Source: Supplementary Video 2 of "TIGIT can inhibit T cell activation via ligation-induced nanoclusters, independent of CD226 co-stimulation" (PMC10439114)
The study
The authors examine how TIGIT, a receptor on lymphocytes, is arranged at the immune synapse (the contact a T cell makes with another cell) and how this relates to T cell inhibition. They replace the partner cell with a planar lipid bilayer on glass carrying mobile, purified proteins.

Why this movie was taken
It follows TIGIT over time in live Jurkat T cells (a human T cell line) expressing TIGIT-SNAP, labelled with a fluorescent dye and shown in greyscale; brighter means more TIGIT signal near the bilayer. TIRF microscopy lights only a thin layer next to the bilayer (penetration depth set to 150 nm). Two panels: left, bilayer with the adhesion protein ICAM-1 plus CD111, a nectin that does not bind TIGIT (control); right, ICAM-1 plus CD155, a TIGIT ligand. ICAM-1 is at 100 and the nectin at 400 molecules/µm². Imaged every 3 s for about 30 min; clock in mm:ss, though not visible in the first frame. Scale bars 5 µm.

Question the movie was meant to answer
How is TIGIT distributed at the contact over time, and does this depend on the ligand in the bilayer?

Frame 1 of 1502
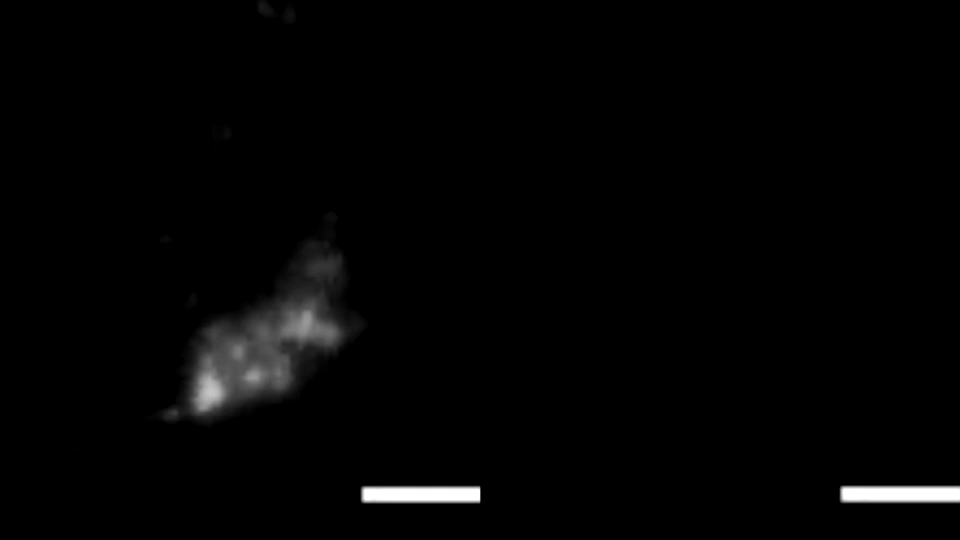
TIGIT is an inhibitory receptor that competes with the costimulatory receptor CD226 for CD155 on partner cells and, once bound, is known to signal through its cytoplasmic tail to dampen T cell activity. Here each Jurkat cell meets a bilayer in place of that partner. Its integrin LFA-1 can grip ICAM-1, while TIGIT, free to diffuse in the membrane, either finds CD155 to bind or meets CD111, which it cannot bind. Because the bilayer proteins are mobile, bound receptor and ligand could gather and be carried together, for instance by actin flow. The experiment asks whether TIGIT reorganises at the contact only when CD155 is there to hold it.

On CD111, a T cell already has membrane close to the bilayer: TIGIT marks an irregular, elongated footprint nearly 10 µm long, with a thin projection at one end. TIGIT is patchy without ligand, but some brighter patches may simply be membrane folds or vesicles pressed nearer the glass, since TIRF signal rises steeply with proximity. On CD155, no TIGIT is detectable, so probably no cell has landed in this field yet. That difference reflects contact timing and says nothing yet about the ligand's effect.

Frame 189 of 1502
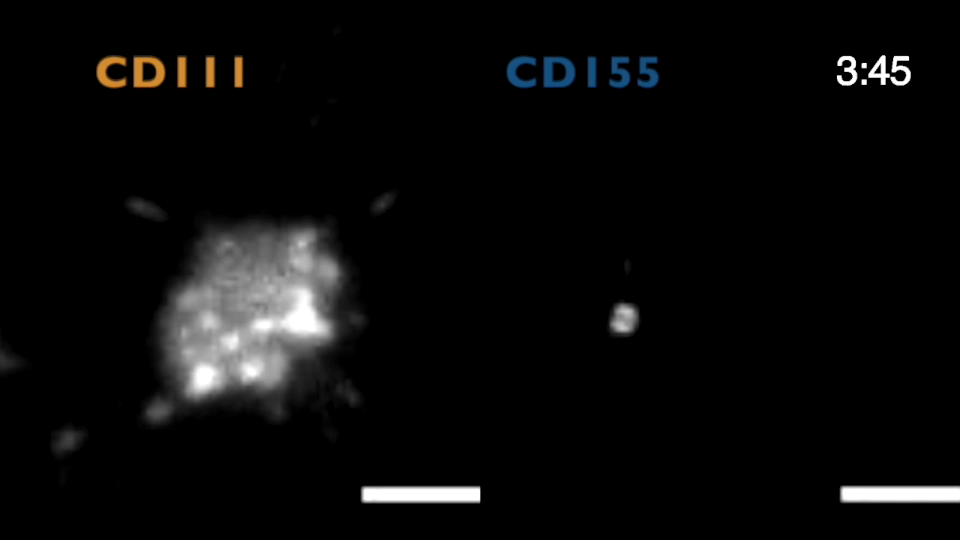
The T cell on CD111 flattens onto the bilayer, probably through LFA-1 gripping ICAM-1 while actin pushes the membrane outward. Its elongated footprint fills out into a broad contact about 8 µm across within roughly the first two minutes. After that its area changes little, but TIGIT signal keeps rising, so more membrane is probably settling closer to the glass. Thin projections appear and withdraw around the edge as the cell probes its surroundings. TIGIT covers most of the contact, and its brightest patches have stayed in nearly the same places since the start while intensifying. With no ligand to trap TIGIT, they are more likely closely apposed folds or TIGIT-bearing vesicles than bound clusters.

On CD155, a T cell seems to make its first touch between 3:06 and 3:45, through a TIGIT-positive spot only about 1 µm wide, perhaps the tip of a microvillus. CD155 could already be holding TIGIT there, but close apposition alone could give this signal.

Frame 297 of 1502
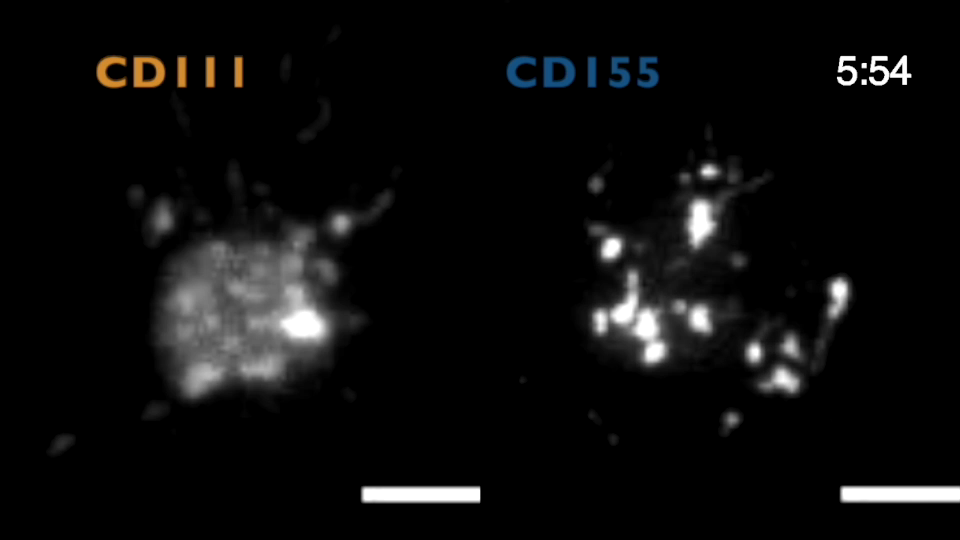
On CD155, the T cell touches down at many separate points, and TIGIT builds up strongly at each. The first spot gives way to a small group of foci by 4:06. By 4:30 new foci have appeared several micrometres away, too scattered to be fragments of the first, so they are probably the tips of other microvilli or filopodia landing. Most then brighten roughly in place, and by 5:54 they span about 11 µm, some joined to thin processes. Ligand trapping would explain this: TIGIT diffuses in, binds CD155 and stays. The foci show no clear inward transport yet. Only a faint haze lies between them, so TIGIT there may be depleted, or the membrane may still be too far from the glass.

On CD111, the contact stays about the same size while TIGIT becomes dimmer and more even. Several of the patches that had been brightening fade, which fits transient folds or vesicles better than bound clusters, though one bright patch near the edge persists. Thin projections keep probing outside the contact.

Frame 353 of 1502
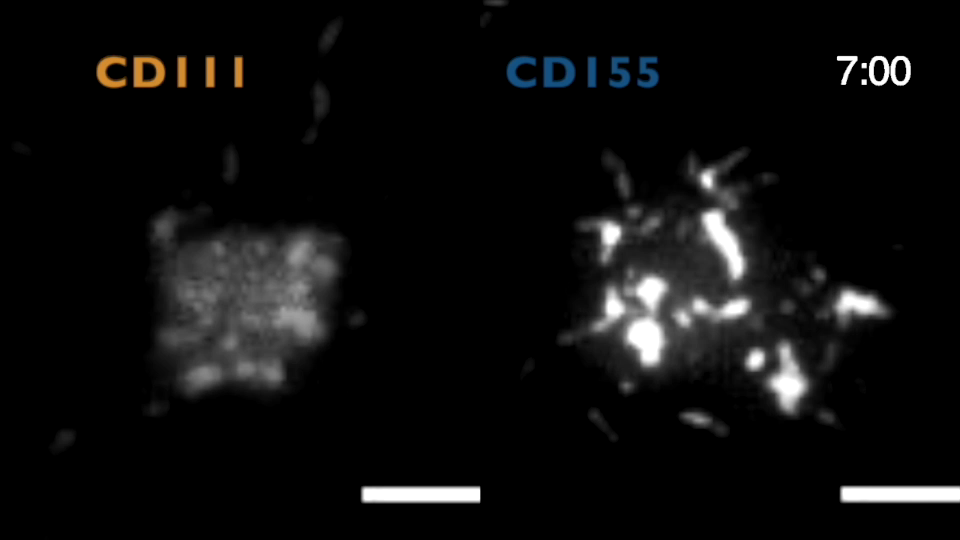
On CD155, the T cell is settling and spreading onto the bilayer between its TIGIT foci, while the foci grow, join and change shape, as expected if mobile receptor-ligand pairs are caught in clusters that the cell can still pull about. The haze between foci strengthens severalfold and fills most gaps, more than doubling the area of membrane in view to about 70 µm² by 7:00, so the cell body is probably coming down closer. TIGIT there remains far dimmer than in the foci, which favours real enrichment, though uneven membrane height could still contribute.

Two neighbouring foci fuse into a streak by 6:06, which joins others into a branched mass by 6:39, then divides into separate bright bodies by 7:00. Another focus lengthens to about 3 µm and pivots. Actin-driven movement of the overlying protrusions probably drags and reshapes these clusters, but they still do not converge on the centre.

On CD111, the one persistent bright patch fades between about 6:06 and 6:39, leaving TIGIT spread diffusely across a similar-sized contact. Without ligand, no patch has yet held TIGIT durably.

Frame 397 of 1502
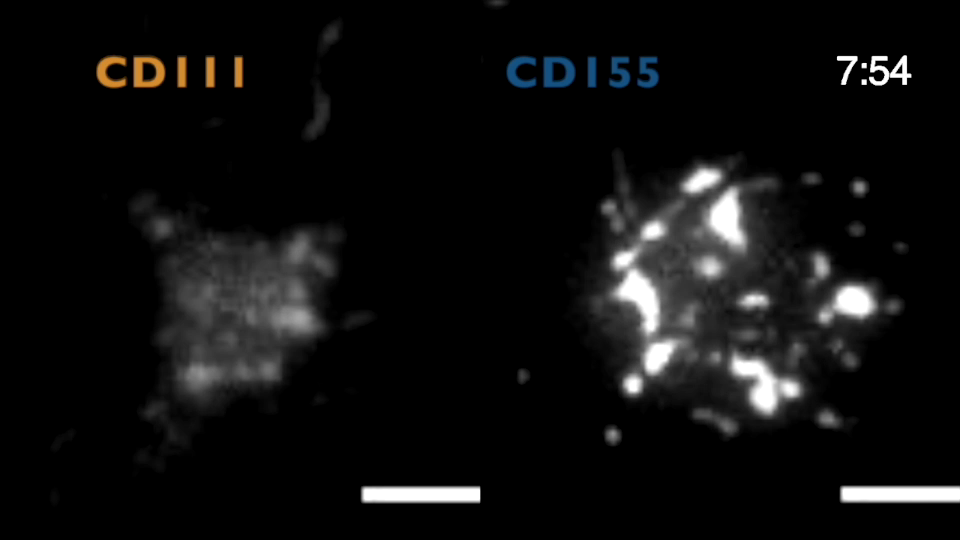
On CD155, the T cell is rearranging its TIGIT clusters into a broken ring near the edge of the contact, rather than collecting them at the centre. Two neighbouring clusters join into a bar by about 7:18. By 7:45 the bar's upper part has merged with a cluster nearer the edge, while its lower part has separated. Another cluster, opposite, grows a branch, and a central streak shrinks to a small spot. TIGIT-CD155 assemblies therefore persist while exchanging material, probably as actin and shifting membrane contact pull on them. The haze between them keeps strengthening and extends into the side that was still sparse, enlarging the contact by about a third to nearly 14 µm across, so the cell is still settling and spreading.

Outside the contact, one thin process shortens to a spot that then stays put, and other stationary spots appear. These may be protrusion tips held by CD155, or membrane fragments left behind.

On CD111, TIGIT dims further over a similar area, while faint projections extend from one corner. The patches remaining there are far weaker than the CD155 clusters.

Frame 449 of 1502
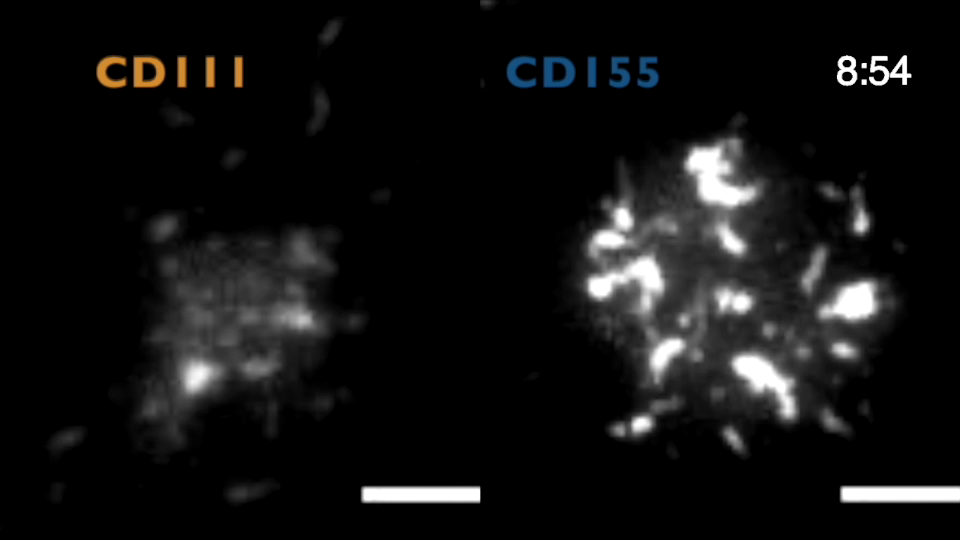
On CD155, the T cell keeps remodelling its TIGIT clusters without dispersing them, so TIGIT-CD155 assemblies seem to hold together yet stay deformable. Near one edge, separate clusters join into a curved bar about 4 µm long by 8:03. It branches outward by 8:27, then breaks into several bright bodies by 8:45. Another pair fuses by 8:27, leaving a short streak on its inner side, while the large cluster across the contact hardly moves. Local pulling by actin, or protrusions landing and lifting, could produce such uneven behaviour. Clusters still do not gather centrally, although small foci persist there.

Two of the outlying spots merge into a streak by about 8:36. That favours protrusions still attached to the cell over inert fragments, at least there.

On CD111, one patch near the edge brightens and sharpens while TIGIT elsewhere stays dim. It is probably a fold or vesicle near the glass, so an isolated bright spot does not require ligand; the widespread, strong clustering appears only on CD155.

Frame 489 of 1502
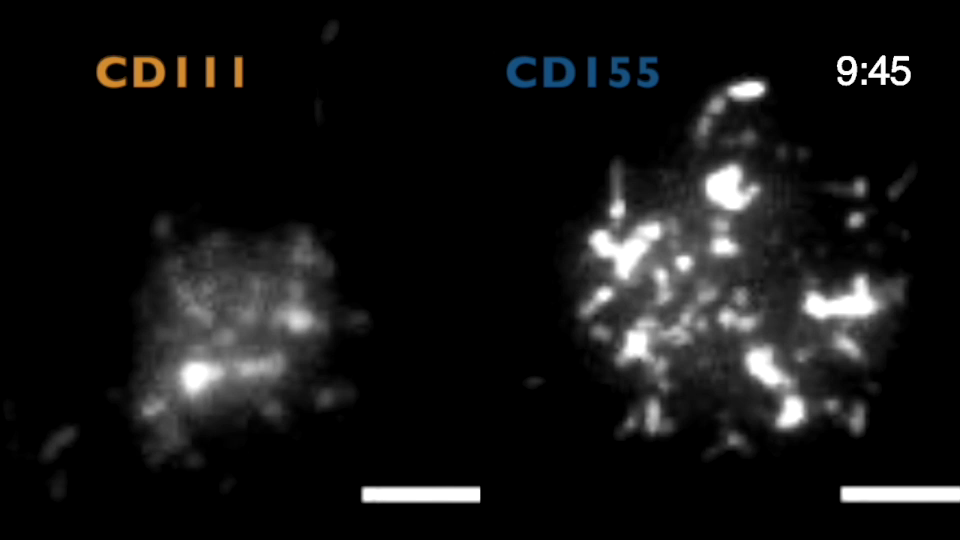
On CD155, the T cell pushes part of a TIGIT cluster outward, the opposite of the inward transport that carries many receptors at T cell synapses. The cluster at one edge stretches into a bar by 9:06 and thins into a beaded chain by about 9:20. By 9:27 its leading end is a separate bright body, which reaches about 4 µm beyond the remaining cluster by 9:45. A growing protrusion probably carries TIGIT at its tip, where fresh CD155 can hold it.

Many small foci also appear in the contact interior from about 9:06, mostly toward one side. They may be new clusters forming as membrane settles onto unoccupied CD155, or fragments of nearby larger ones. Elsewhere, a streak fuses with a large edge cluster into a bar about 3 µm long by 9:33, and another cluster splits in two.

On CD111, the bright patch persists and a neighbouring one strengthens into a band beside it, but TIGIT stays mostly diffuse. A fold of closely apposed membrane still explains this best.

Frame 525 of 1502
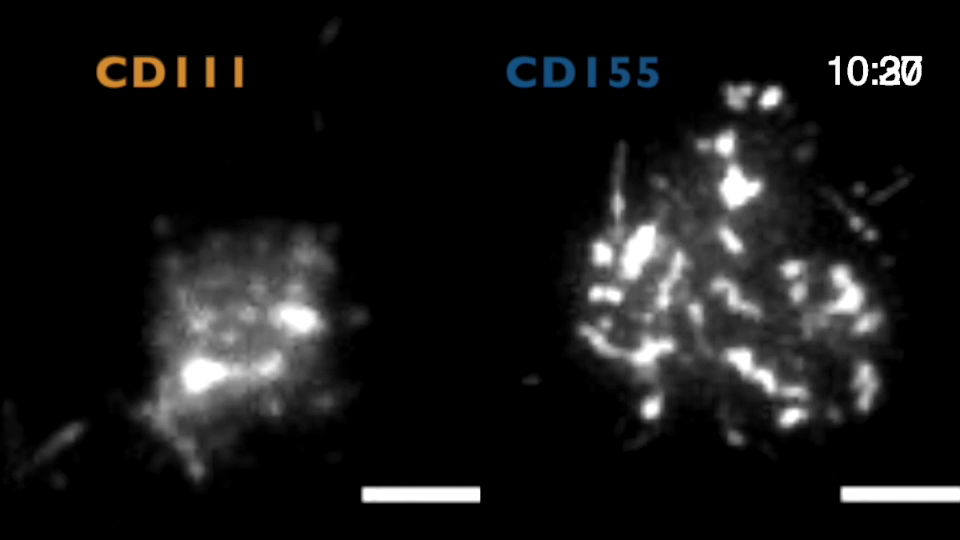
On CD155, the T cell is drawing its TIGIT clusters out into narrow, bent streaks, as if mobile TIGIT-CD155 assemblies were being pulled along actin structures or ridges of close membrane contact. Many of the small interior foci are replaced by short streaks from about 10:15, so they probably coalesce rather than disperse. A compact cluster near one edge becomes a chain over 3 µm long by 10:27. Meanwhile, other clusters divide: the large bar separates from 10:15, and a branched cluster opposite rounds into a U before splitting by 10:21.

The body pushed outward earlier stays in place as its beaded link fades by about 10:06, then divides in two. CD155 probably anchors it there, though a protrusion above the evanescent field could still connect it to the cell. Clusters still do not converge centrally.

On CD111, both bright patches strengthen and a thin projection probes outward. Their persistence since around 9:00 shows that durability alone does not prove ligand binding.

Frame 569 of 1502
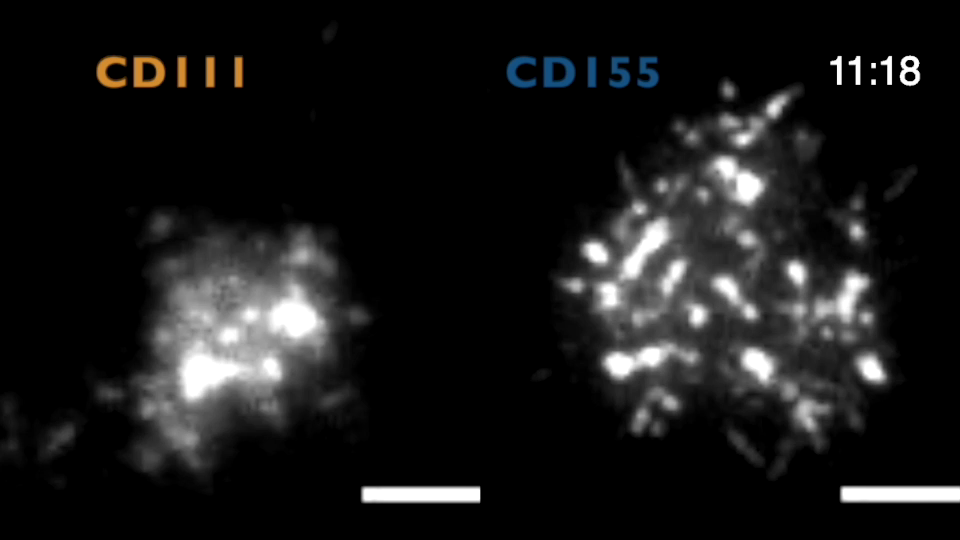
On CD155, the T cell condenses several of its TIGIT streaks into compact clusters, while fresh, dimmer TIGIT structures appear mainly at the edge. Two interior foci fuse into one by 10:45, a long chain shortens to a single dense body by about 11:00, and a curved chain breaks into two bodies that then rejoin as a bar. Bound TIGIT probably coalesces when local pulling eases. Other interior streaks barely move, so stable and reshaping clusters coexist, still without central collection.

One edge cluster extends thin branches inward by 10:54, which become scattered foci by 11:12. By then, small foci and short processes also fringe much of the contact, and one outlying cluster stretches outward. Newly landing protrusions probably engage unoccupied CD155 there, though fragmentation could add foci.

On CD111, the two bright patches persist and strengthen, small spots brighten between them, and one corner spreads through ragged projections. TIGIT otherwise stays diffuse, so membrane settling closer or vesicle gathering remains likelier than ligand-driven clustering.

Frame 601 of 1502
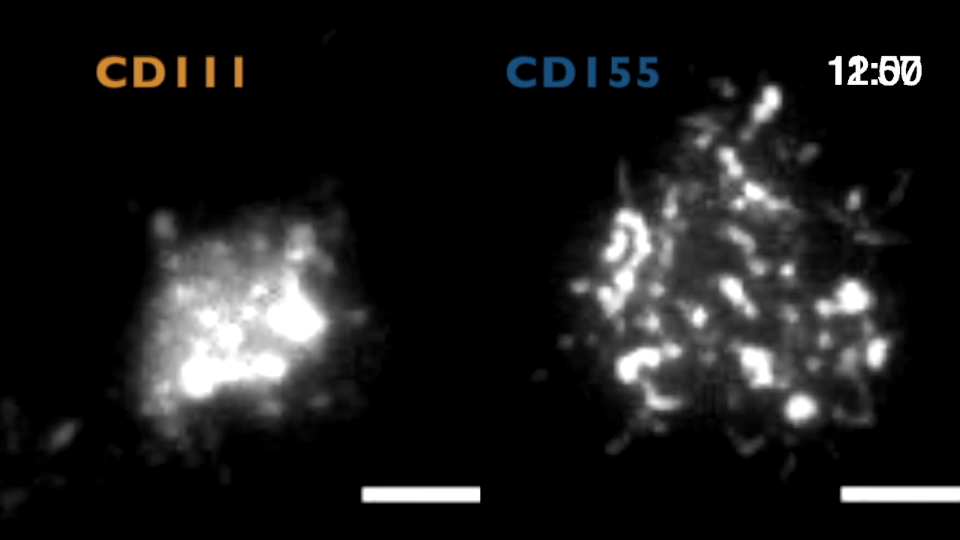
On CD155, the T cell moves its TIGIT clusters back and forth between compact and stretched forms, so bound assemblies stay deformable about eight minutes after landing. Near one edge, a bar breaks up by 11:33. Its pieces crowd together with a neighbouring focus, then link into a hooked band by about 12:00. Another edge cluster condenses from a branched form into one round body by 11:42, while an upper pair is drawn into a thin chain. A central streak stays almost fixed, so the forces are probably local, from actin or shifting membrane contact, rather than one inward flow. Clusters still do not collect centrally.

On CD111, TIGIT brightens across most of the contact, and the spots between the two bright patches strengthen until they almost join. Meanwhile, the ragged corner withdraws. Brightening of the diffuse signal as well as the spots suggests membrane settling closer to the glass, though TIGIT-bearing vesicles gathering above the contact could add to it.

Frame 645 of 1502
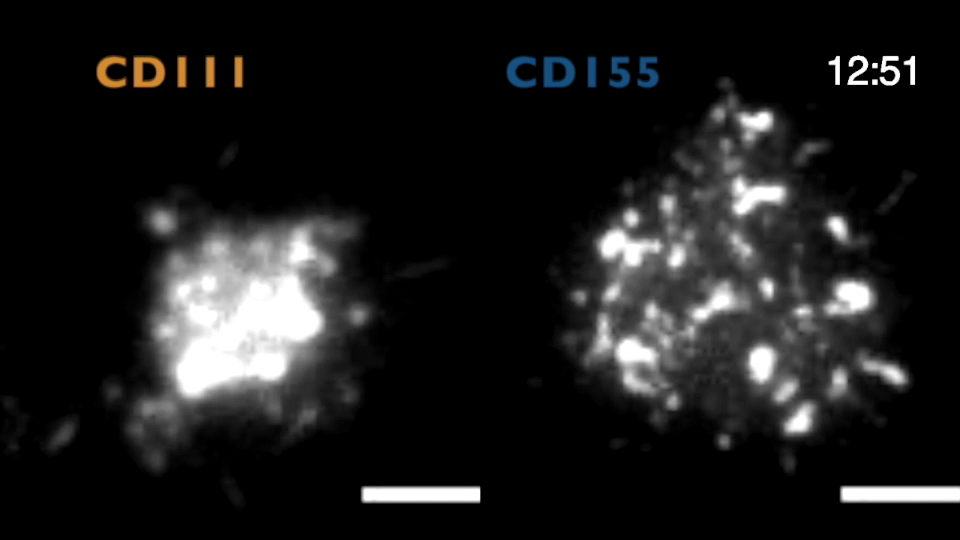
On CD155, the T cell breaks, stretches and reforms its TIGIT clusters within tens of seconds, so bound assemblies behave more like deformable patches than fixed scaffolds. The hooked band near one edge fragments by 12:15, and some pieces gather into a compact focus by 12:33. Across the contact, a round edge body is drawn into a streak over 2 µm long by 12:15, then splits into a dense outer body and a smaller inner one by 12:33. The central streak, nearly fixed until now, shrinks and becomes branched, while a chain above it condenses into a bar. One edge cluster extends outward by 12:51, yet its large neighbour barely moves, so pulling is still probably local. Clusters remain scattered.

On CD111, the bright patches and intervening spots join into one broad mass as the surrounding signal also strengthens, and thin projections come and go. Closer membrane or gathered vesicles could explain this. Brightness alone therefore no longer separates the conditions; the many discrete, mobile clusters on CD155 do.

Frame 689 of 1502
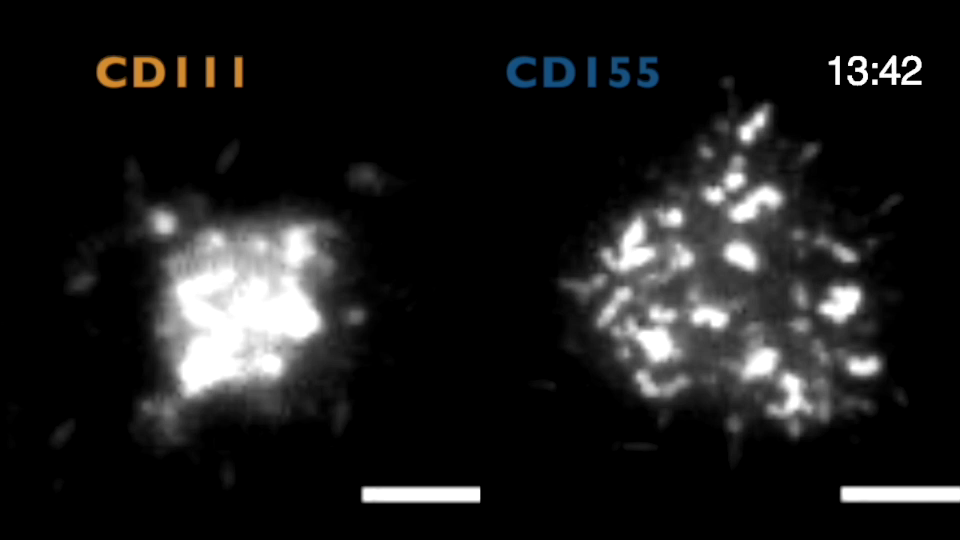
On CD155, the T cell consolidates small TIGIT structures in the contact interior into fewer, denser clusters. A faint streak and a neighbouring focus join by about 13:10 and brighten into one compact body by 13:36. The old central streak pulls in its branches and shortens to a small bar. Coalescence of mobile TIGIT-CD155 assemblies probably explains this, though fresh TIGIT binding or closer membrane could add to the brightening.

At the edge, the earlier outward extension shortens into a compact body slightly closer to the cell, so its protrusion has probably retracted with TIGIT in tow. A nearby cluster becomes branched, another edge body thins and dims, yet the large cluster between them stays put. Forces thus still look local, and even the interior clusters condense where they lie rather than gathering at one centre.

On CD111, the broad bright mass spreads further across a similar-sized contact while the ragged corner shrinks. That still fits membrane or vesicles settling closer to the bilayer better than discrete clustering.

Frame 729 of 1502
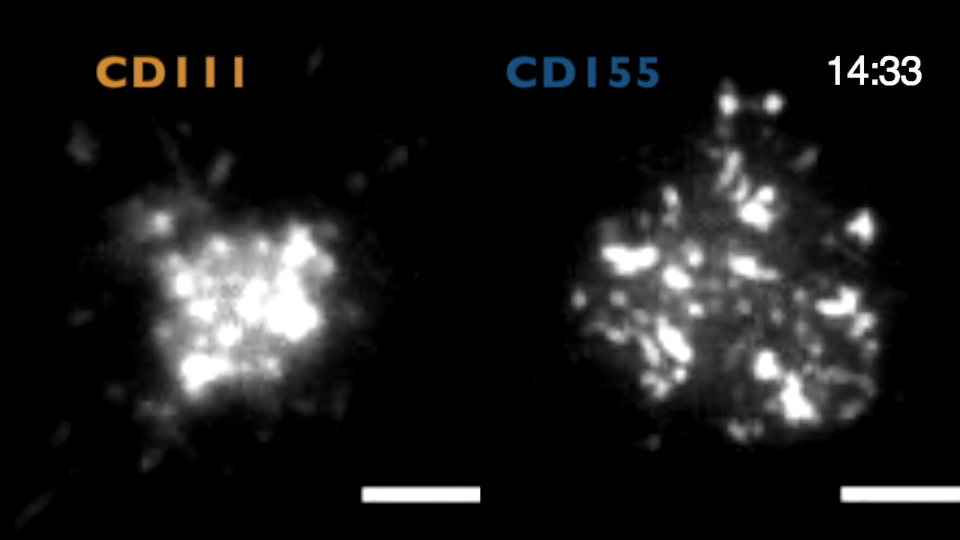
On CD155, the T cell again pulls its TIGIT clusters apart after bringing some together, so bound assemblies can still divide about eleven minutes after first touch. Near one edge, a large cluster absorbs neighbouring pieces into a broad bar by 14:15, opens into a loop by 14:21, then breaks into a streak and fragments by 14:33. The outermost body stretches along the edge and splits into two dots about 2 µm apart, probably as protrusions carrying it diverge. A smaller cluster across the contact shifts about 1 µm outward and brightens, while its neighbour farther along that edge fragments into thin streaks. The central body stays compact until 14:21, then elongates in place. Opposing local forces explain this better than inward flow.

On CD111, the broad bright mass dims between its strongest patches and resolves into separate spots within a similar-sized contact, while projections probe from one corner. Membrane lifting locally or vesicles dispersing could explain this, and supports a reversible accumulation that needs no ligand.

